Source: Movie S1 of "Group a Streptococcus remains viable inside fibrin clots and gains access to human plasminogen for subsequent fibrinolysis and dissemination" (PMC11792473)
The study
The authors trap Group A Streptococcus (Streptococcus pyogenes, a skin-tropic patient isolate, AP53, with a naturally inactive CovS sensor) in fibrin clots made from human fibrinogen and thrombin, and follow bacteria and clot by live imaging. Human plasminogen is the precursor of plasmin, a protease that can act on fibrin; this strain makes a plasminogen-binding M-protein and streptokinase, a plasminogen activator.

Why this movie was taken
It shows wild-type bacteria enclosed in a clot without plasminogen bound to them beforehand. After clot formation, labelling and washes to remove untrapped bacteria, Todd-Hewitt broth and plasminogen (7 µg/mL) were added just before imaging at 37°C. Left panel: DIC, showing bacteria and clot texture. Right panel: green fluorescence, fibrin clot labelled with DyLight 488 NHS-ester, an amine-reactive dye; the bacteria carry no stated fluorescent marker. One frame every 10 min; printed clock 0 to 540 min. Scale bar 50 µm.

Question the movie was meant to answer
What happens to the fibrin clot and to the bacteria in it over time when plasminogen is supplied from outside, and when?

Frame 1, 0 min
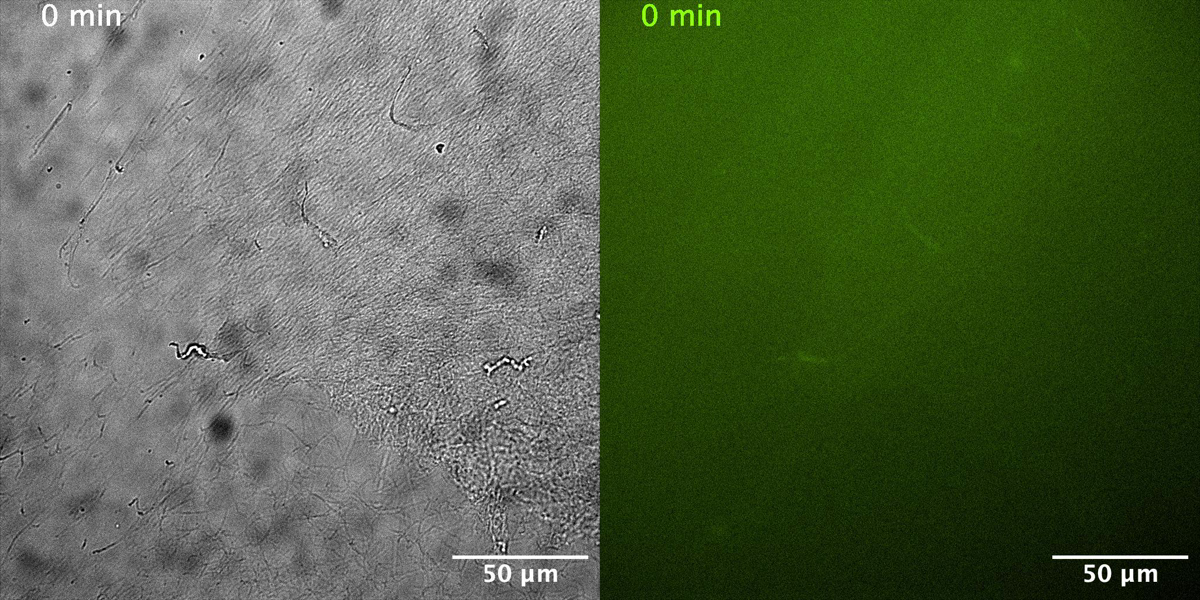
Streptococci sit trapped in an intact fibrin clot, and little or no lysis has occurred yet. Thrombin has cut fibrinogen into fibrin monomers, which polymerise into a fibrous gel: the DIC panel shows fine, partly aligned fibres across much of the field and a coarser, granular region of clot. The labelled fibrin gives a broad haze whose uneven brightness may partly reflect illumination. A few short, kinked chains about 20 µm long are probably cocci that stayed joined after division; the smoother, longer strands may be fibrin bundles. Faint fluorescent streaks coincide with a kinked chain and with one strand, so the dye may mark bacterial surface amines or fibrin gathered on them.

The bacteria carry no pre-bound plasminogen, so any they use must come from the medium. From other work, strains of this skin-tropic type secrete a streptokinase (SK2b) that activates free plasminogen poorly but acts far better once the plasminogen-binding M-protein holds and opens the molecule [PMC7948469]. Supplied plasminogen therefore probably has to reach and dock on the bacteria before much plasmin forms there. CovS inactivation generally raises streptokinase expression. Plasmin then cuts fibrin into soluble fragments. The experiment asks whether secreted streptokinase and supplied plasminogen can dissolve this clot, how long that takes, and whether the bacteria grow or disperse meanwhile.

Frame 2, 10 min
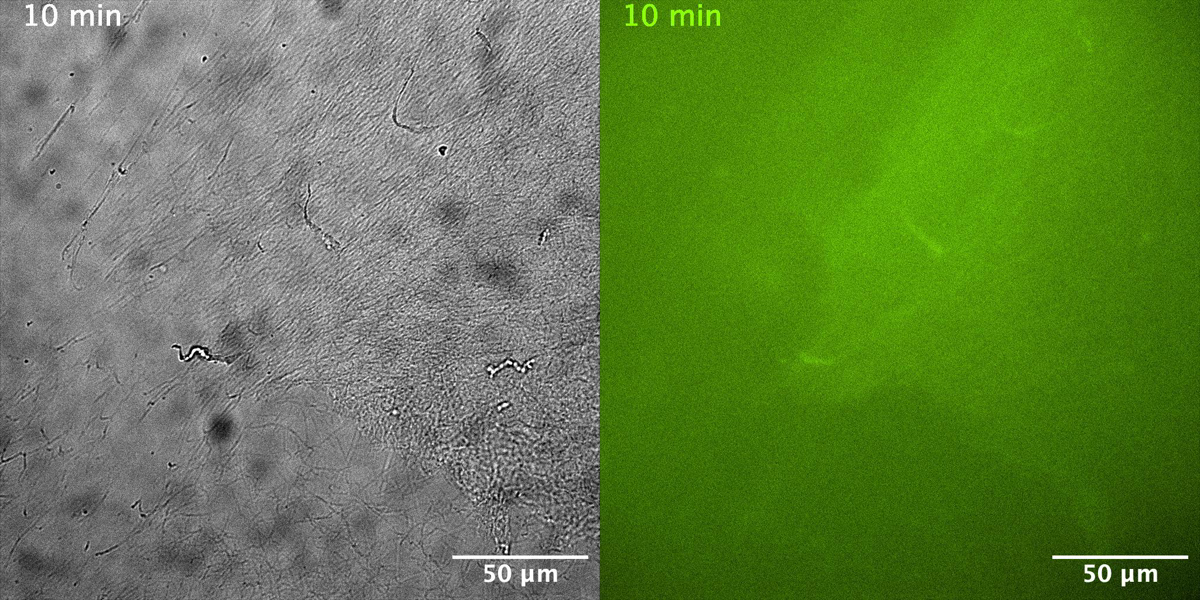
The clot is still intact and the streptococci are still held in it, so ten minutes with plasminogen has not produced visible lysis. The aligned fibres, the granular region and its border all persist in DIC, and the kinked chains keep nearly the same shape and place, with no clear growth. This delay is plausible: plasminogen must diffuse into the gel, and secreted streptokinase must accumulate before enough plasmin forms to cut through whole fibres.

The labelled fibrin looks much brighter across the whole field, but a focus or acquisition change probably explains this, since the washed clot should gain no new dye. Plasmin could relieve dye self-quenching, but the rise is not centred on bacteria and the fibres remain. The stronger signal shows denser fibrin along the aligned fibres. One kinked chain carries a clear streak while the other shows little, which slightly favours locally gathered fibrin over uniform labelling of bacterial surfaces.

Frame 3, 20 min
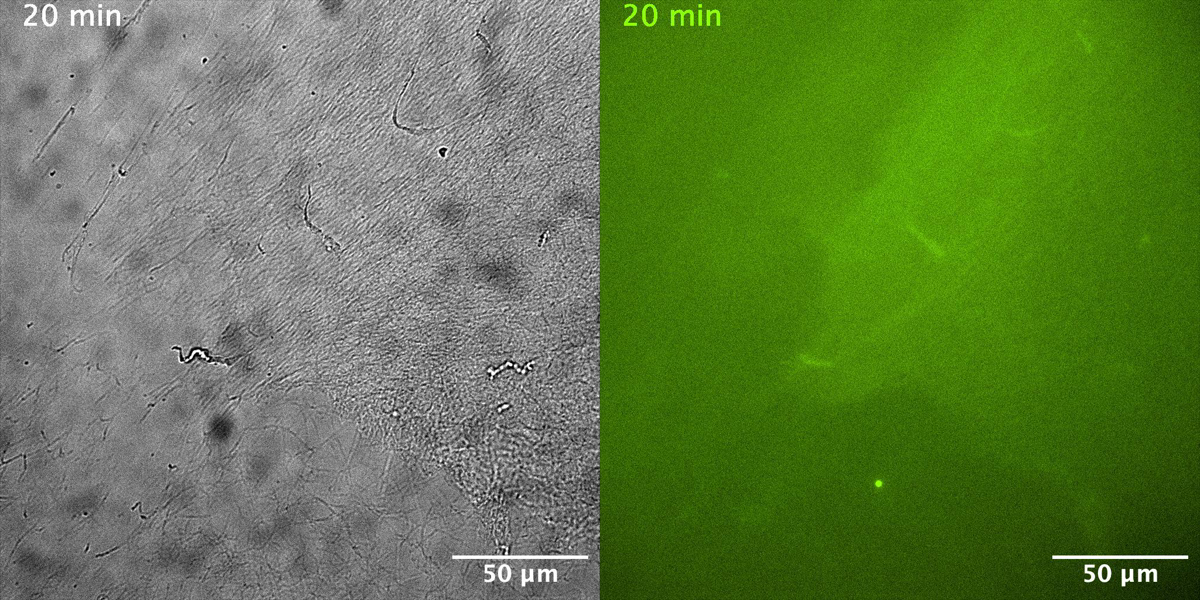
The clot still holds, and the streptococci remain trapped 20 minutes after plasminogen was added. In DIC, the aligned fibres, the granular region and its border are unchanged, and the kinked chains keep their shape and place without clear lengthening. That is unsurprising for bacteria: in rich broth, *S. pyogenes* typically needs more than 20 minutes to double, and washed cells may first pass through a lag.

The labelled fibrin now separates more clearly into a denser band along the aligned fibres and dimmer clot beside it. The dimmer clot has faded slightly, but its fibres persist and no cleared zone surrounds any chain, so a small focus shift or bleaching is likelier than lysis. Loss of loosely held labelled protein is also possible. The streaks on one chain and one strand stay in place, so that labelled material is firmly attached. If plasmin is forming, it has not yet cut enough fibrin to open the network visibly.

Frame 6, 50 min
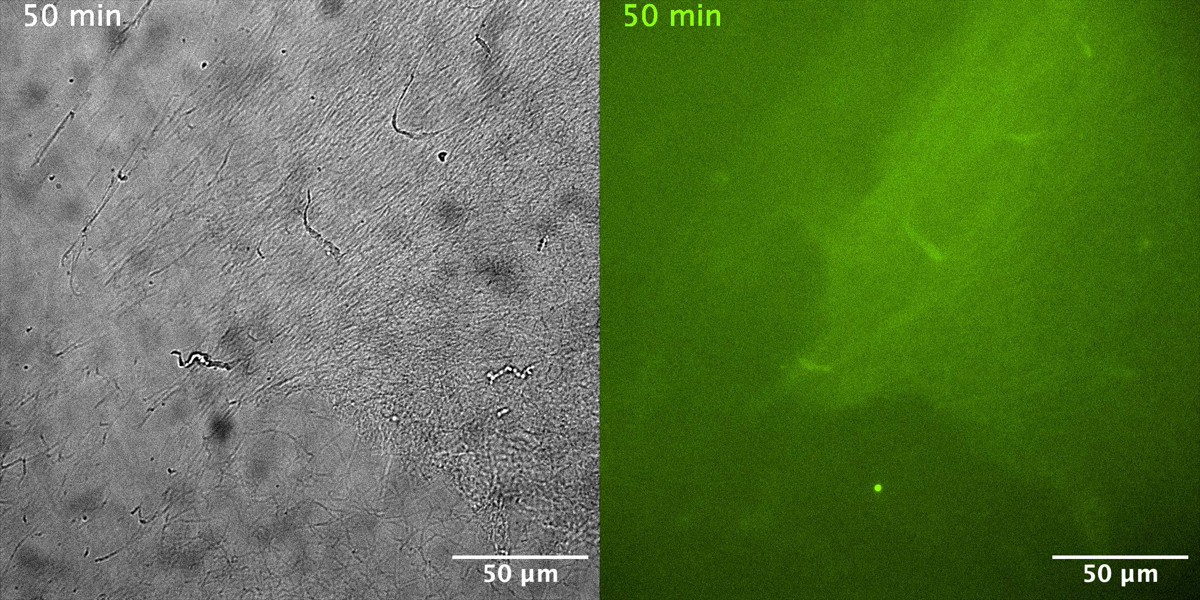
The clot still holds the streptococci 50 minutes after plasminogen was added, and its fibre network has not visibly opened. In DIC the aligned fibres, the thin fibres beside them and the granular region all persist. The two kinked chains keep their outlines without clear lengthening, which suggests that these washed bacteria are still in lag or growing very slowly despite the rich broth.

The labelled fibrin has faded gradually in the dimmer clot, while the dense aligned band has kept more of its signal, so its edge stands out better. This unequal loss makes uniform bleaching alone a weaker explanation than my earlier note implied. Weakly held labelled protein may be washing out of the gel, or slow diffuse plasmin activity may be releasing fragments, though focus drift could also contribute. The fading is not centred on the chains and the fibres remain, so this is not yet evidence of lysis driven by the bacteria.

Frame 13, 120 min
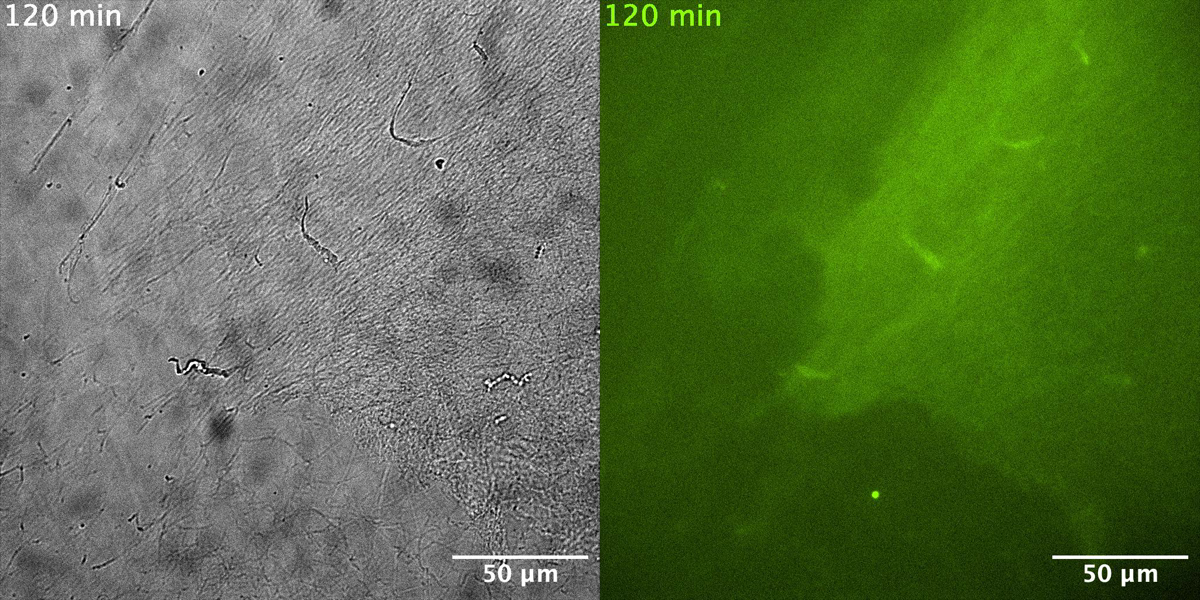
The clot still holds the streptococci at 120 minutes: the aligned fibres, the finer fibres beside them and the granular region all persist in DIC, with no cleared zone around any chain. The small shift is shared by clot and bacteria, so it is drift rather than release. Streptokinase and plasminogen have therefore not produced enough plasmin here to open the network, or fibres are being nicked but still hold together.

The kinked chains have not clearly lengthened. Growing *S. pyogenes* would be expected to have doubled at least once in two hours of rich broth, so these cells are probably in a long lag or were stressed by labelling and washing, which could also limit streptokinase secretion.

The labelled dense band and streaks stand out more as the surrounding haze declines, and a faint curved strand has emerged from it. Loss of loose labelled protein or a focus change fits this better than the diffuse plasmin activity I suggested earlier. Several smoother strands also carry streaks, and one looks beaded, so some may be bacterial chains rather than fibrin bundles.

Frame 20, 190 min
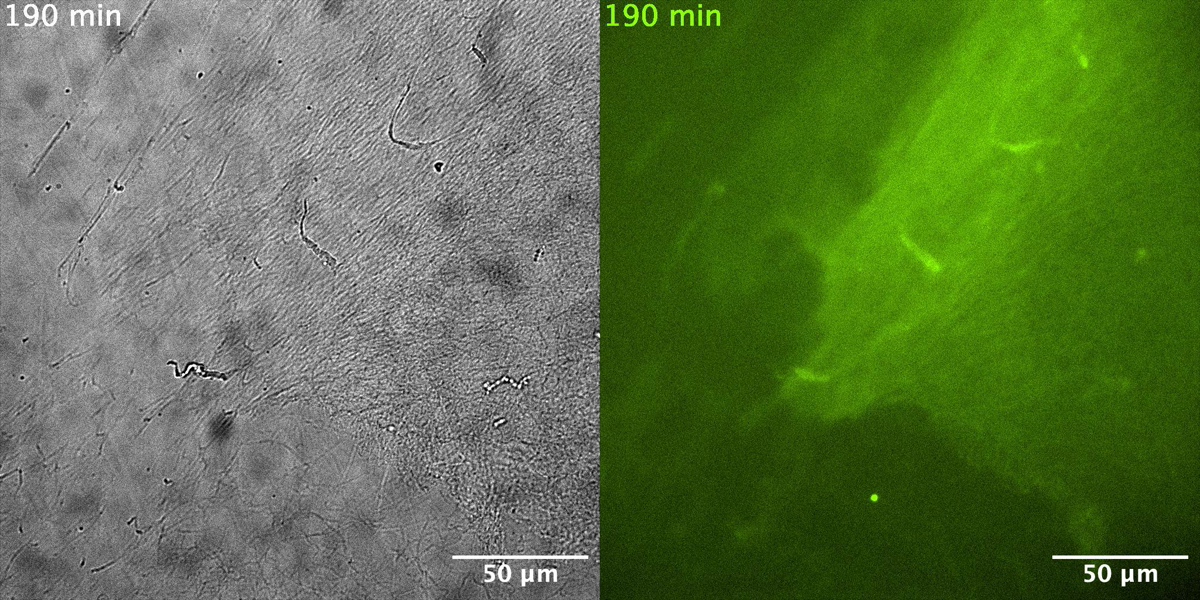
The clot remains intact and the streptococci remain trapped at 190 minutes. The aligned fibres and granular region keep their arrangement in DIC, and the border of the dense labelled fibrin sharpens without retreating. Thin fibres still cross the dim area below this band, so it is lightly labelled or out-of-focus clot, not a lysed hole. If plasmin is forming here, it has yet to cause visible loss of the network.

The kinked chains keep their outlines after more than three hours in broth. An ordinary lag is becoming a less comfortable explanation; confinement in the gel, injury during labelling and washing, or arrested growth are plausible alternatives. Cells that do not grow may still secrete some streptokinase.

The labelled dense band has brightened by about a tenth since 120 minutes while the dim clot has faded by 3–8%, so fading haze or a simple display rescaling cannot explain both. The left-hand chain, the strands and the small particles keep the same sharpness in DIC, which also argues against a field-wide focus drift. Fibrin may be gathering or settling into this plane within the band, or early plasmin cuts may be relieving dye quenching, but the brightening does not centre on the chains.

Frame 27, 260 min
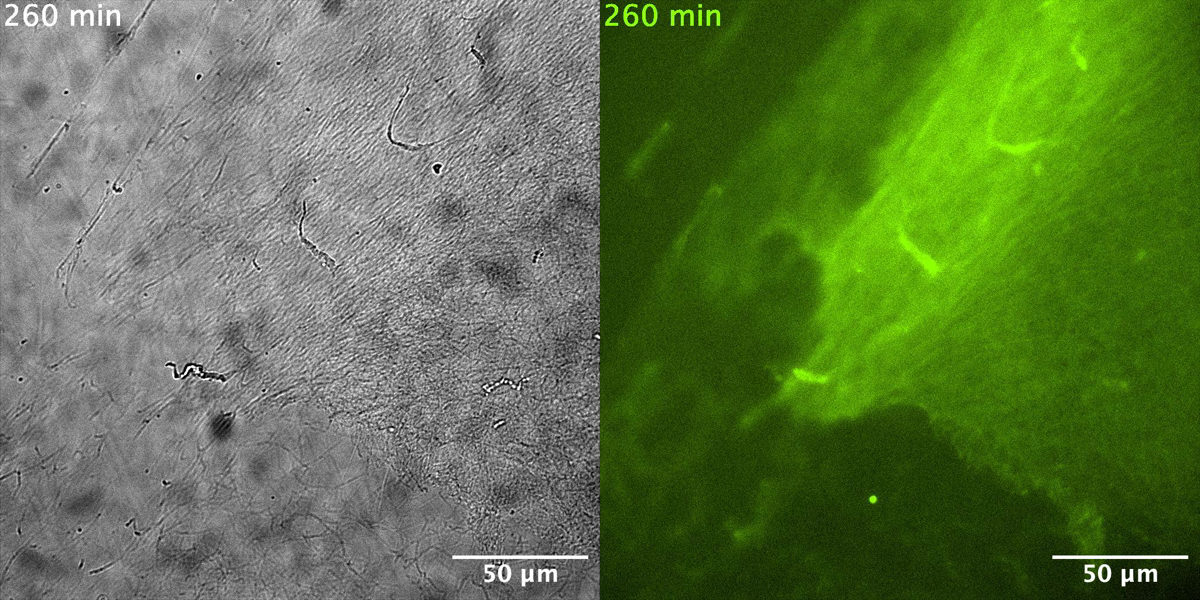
The clot still encloses the streptococci at 260 minutes and has not opened, but its granular region has begun to loosen. Since about 220 minutes this region has lost part of its coarse texture in DIC, most near its lower border, whereas the aligned fibres keep theirs. The chain held in the granular region has changed from blurred, bright beads to separate cocci, while the other kinked chain, the strands and small particles look as sharp as before. A field-wide focus change would affect them all, so this part of the gel is probably thinning and letting its chain sink a little. Slow plasmin cutting is the likely cause, though the movie does not report the enzyme. Neither chain has clearly lengthened.

The labelled dense band has brightened by almost a fifth since 190 minutes, its fibres resolve more finely, and signal now follows more of a curved strand whose full length was already visible in DIC, so the strand has not grown. The dim clot is unchanged or fades further, which rules out a simple gain increase. Subsidence that brings more labelled fibrin into this plane, or loosening that relieves dye quenching, could explain a rise confined to the denser fibrin.

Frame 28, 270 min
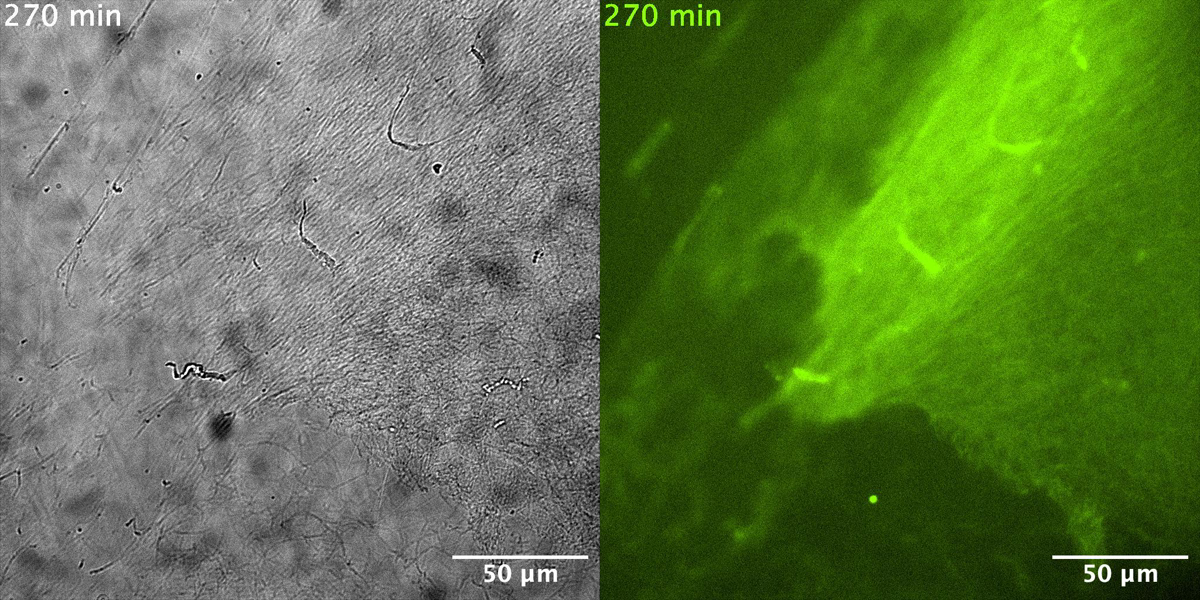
The clot still holds the streptococci at 270 minutes, with no hole and no visible growth in these ten minutes. In DIC, the aligned fibres and the thin fibres in the dim clot persist and the kinked chains keep their outlines, while the lower part of the granular region continues to lose texture slightly.

The labelled dense band brightens by 6–8%, but its borders and streaks stay in place, so fibrin is neither retreating nor visibly being released around the chains. The granular region now brightens as much, and even the dim clot gains a few per cent. This first rise shared by most of the field could include an illumination change, but the fading granular texture is local and fits slow loosening of the gel. Any plasmin formed so far has cut too few fibres to open the network. The frames cannot tell whether streptokinase, plasminogen delivery or bacterial viability is limiting.

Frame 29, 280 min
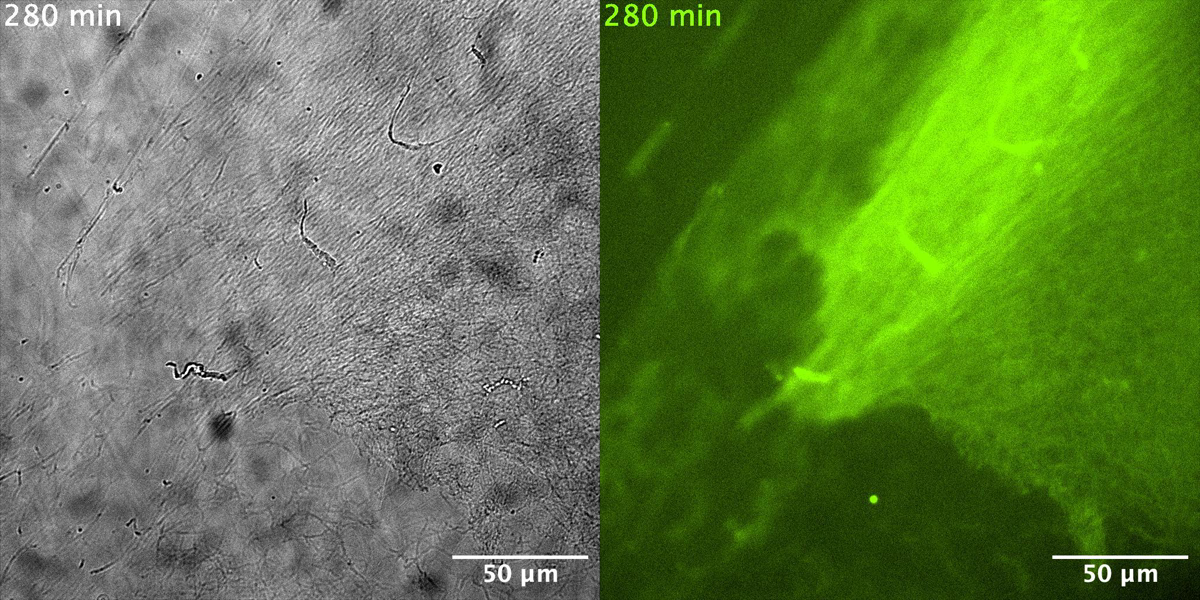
The clot still encloses the streptococci at 280 minutes, but its labelled fibrin has brightened faster in these ten minutes than in the last ten. The rise is about a tenth both along the dense aligned band and in the granular region, and 5–9% in the dim clot. The streaks on the strands stay in place but stand out less because the fibrin around them has caught up, partly as the display nears saturation.

In DIC, the aligned fibres, strands and particles look unchanged, but the lower part of the granular region has lost about a fifth of its texture since 190 minutes and thin individual fibres now show along its border. That gel is probably loosening before it opens. Plasmin cutting could also relieve dye self-quenching, and freed fragments could add a haze, but a rise shared by the whole field may partly be an illumination change. The band's borders have not retreated and no cleared zone surrounds the bacteria, so this looks like a prelude to lysis. The chains show no clear growth.

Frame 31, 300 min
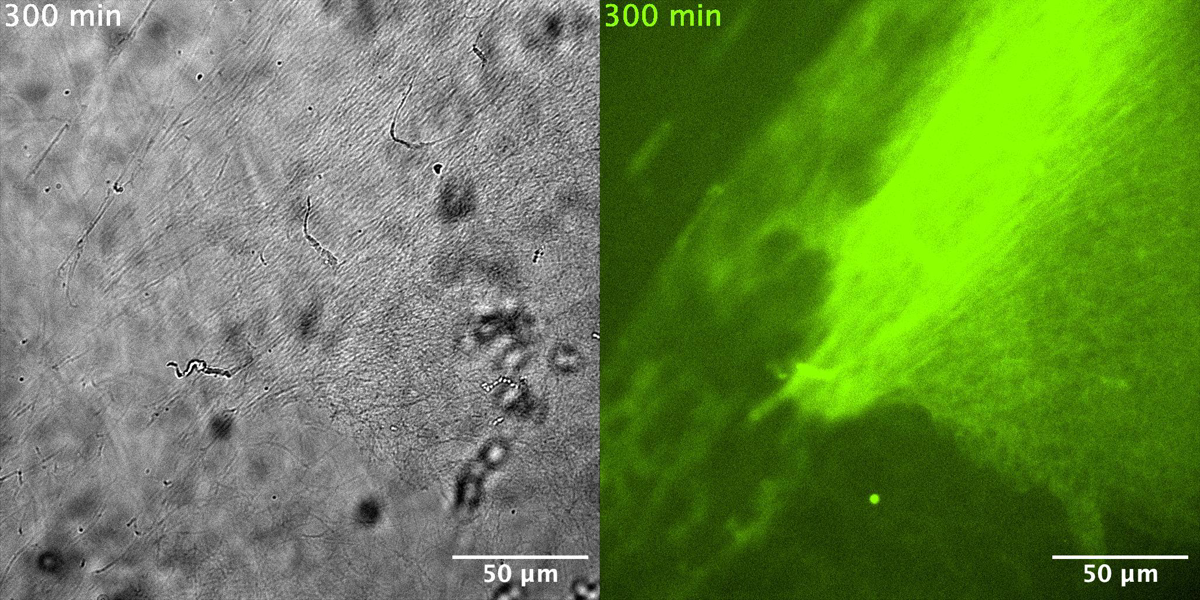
Out-of-focus bodies have reached the granular part of the clot by 300 minutes, the first sign of material moving around the trapped streptococci. Clumps and a short row of rounded, ring-like bodies, absent at 290 minutes, now lie around and below the chain in the granular region, with others at the field's lower edge. They appeared too quickly to have grown here and carry no distinct fibrin label, so they are probably unlabelled bacterial clusters settling or drifting in from another depth. They may have been held higher in the clot and let down as it weakened, or have come from the liquid above; debris is also possible.

The in-focus chains stay in place without clear growth, and the dense fibrin's border has barely moved. Its labelled band keeps brightening until the display saturates, hiding the streaks. In contrast, the granular region has stopped brightening and its fine fibre detail has weakened again. The strands, one kinked chain and the particles remain sharp, so this is probably plasmin loosening this part of the gel rather than a focus shift, but no hole has opened.

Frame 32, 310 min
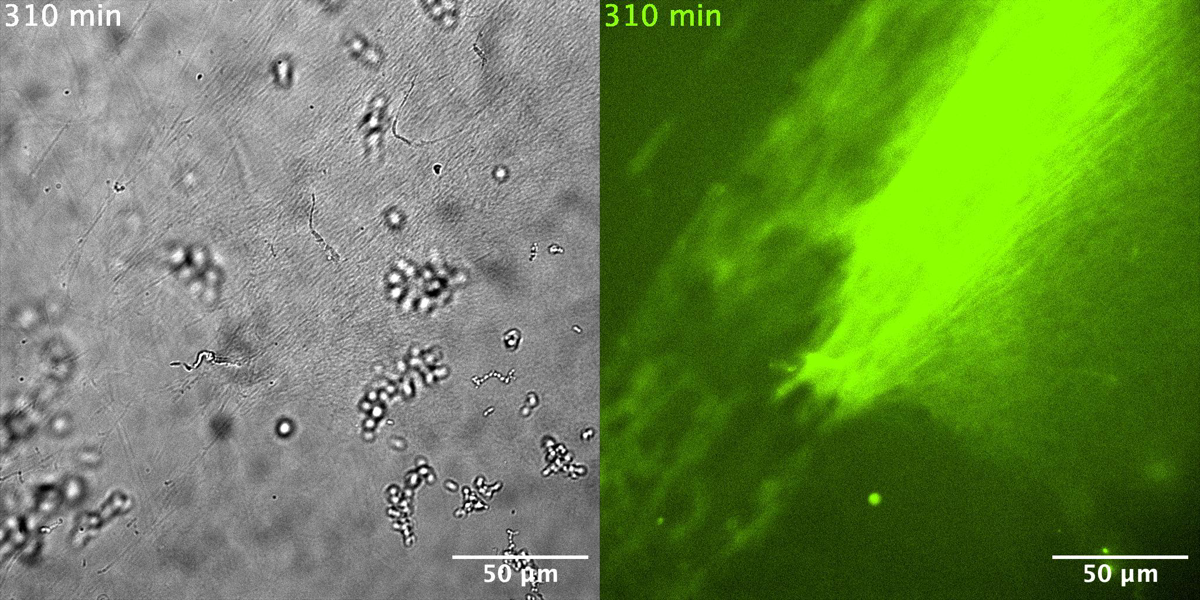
The clot is now visibly lysing. In ten minutes the granular region loses most of its fibre texture in DIC, while its labelled fibrin dims by about a fifth, its lower border dissolves and the projection from that border nearly vanishes. The thin fibres in the dim clot below also fade. Because sharply focused bacteria lie in the cleared area, focus alone cannot explain this, so the softening at 300 minutes was probably early lysis. Plasmin has probably cut enough strands for the mesh to fail abruptly after hours of slow loosening; in other fibrin clots, too, a long slow phase of lysis precedes a fast one [PMC8510862].

The dense aligned band persists, perhaps because it has more fibrin to cut, but its lower tip frays and has drawn back about 5 µm. Clusters of cocci now populate the opened area and beyond, those in the cleared part already close to focus. They were probably held or floating higher up and are settling as the gel gives way; one carries a faint glow, possibly attached fibrin. Both kinked chains stay nearby but shift or change shape, suggesting looser anchorage, with no clear growth.

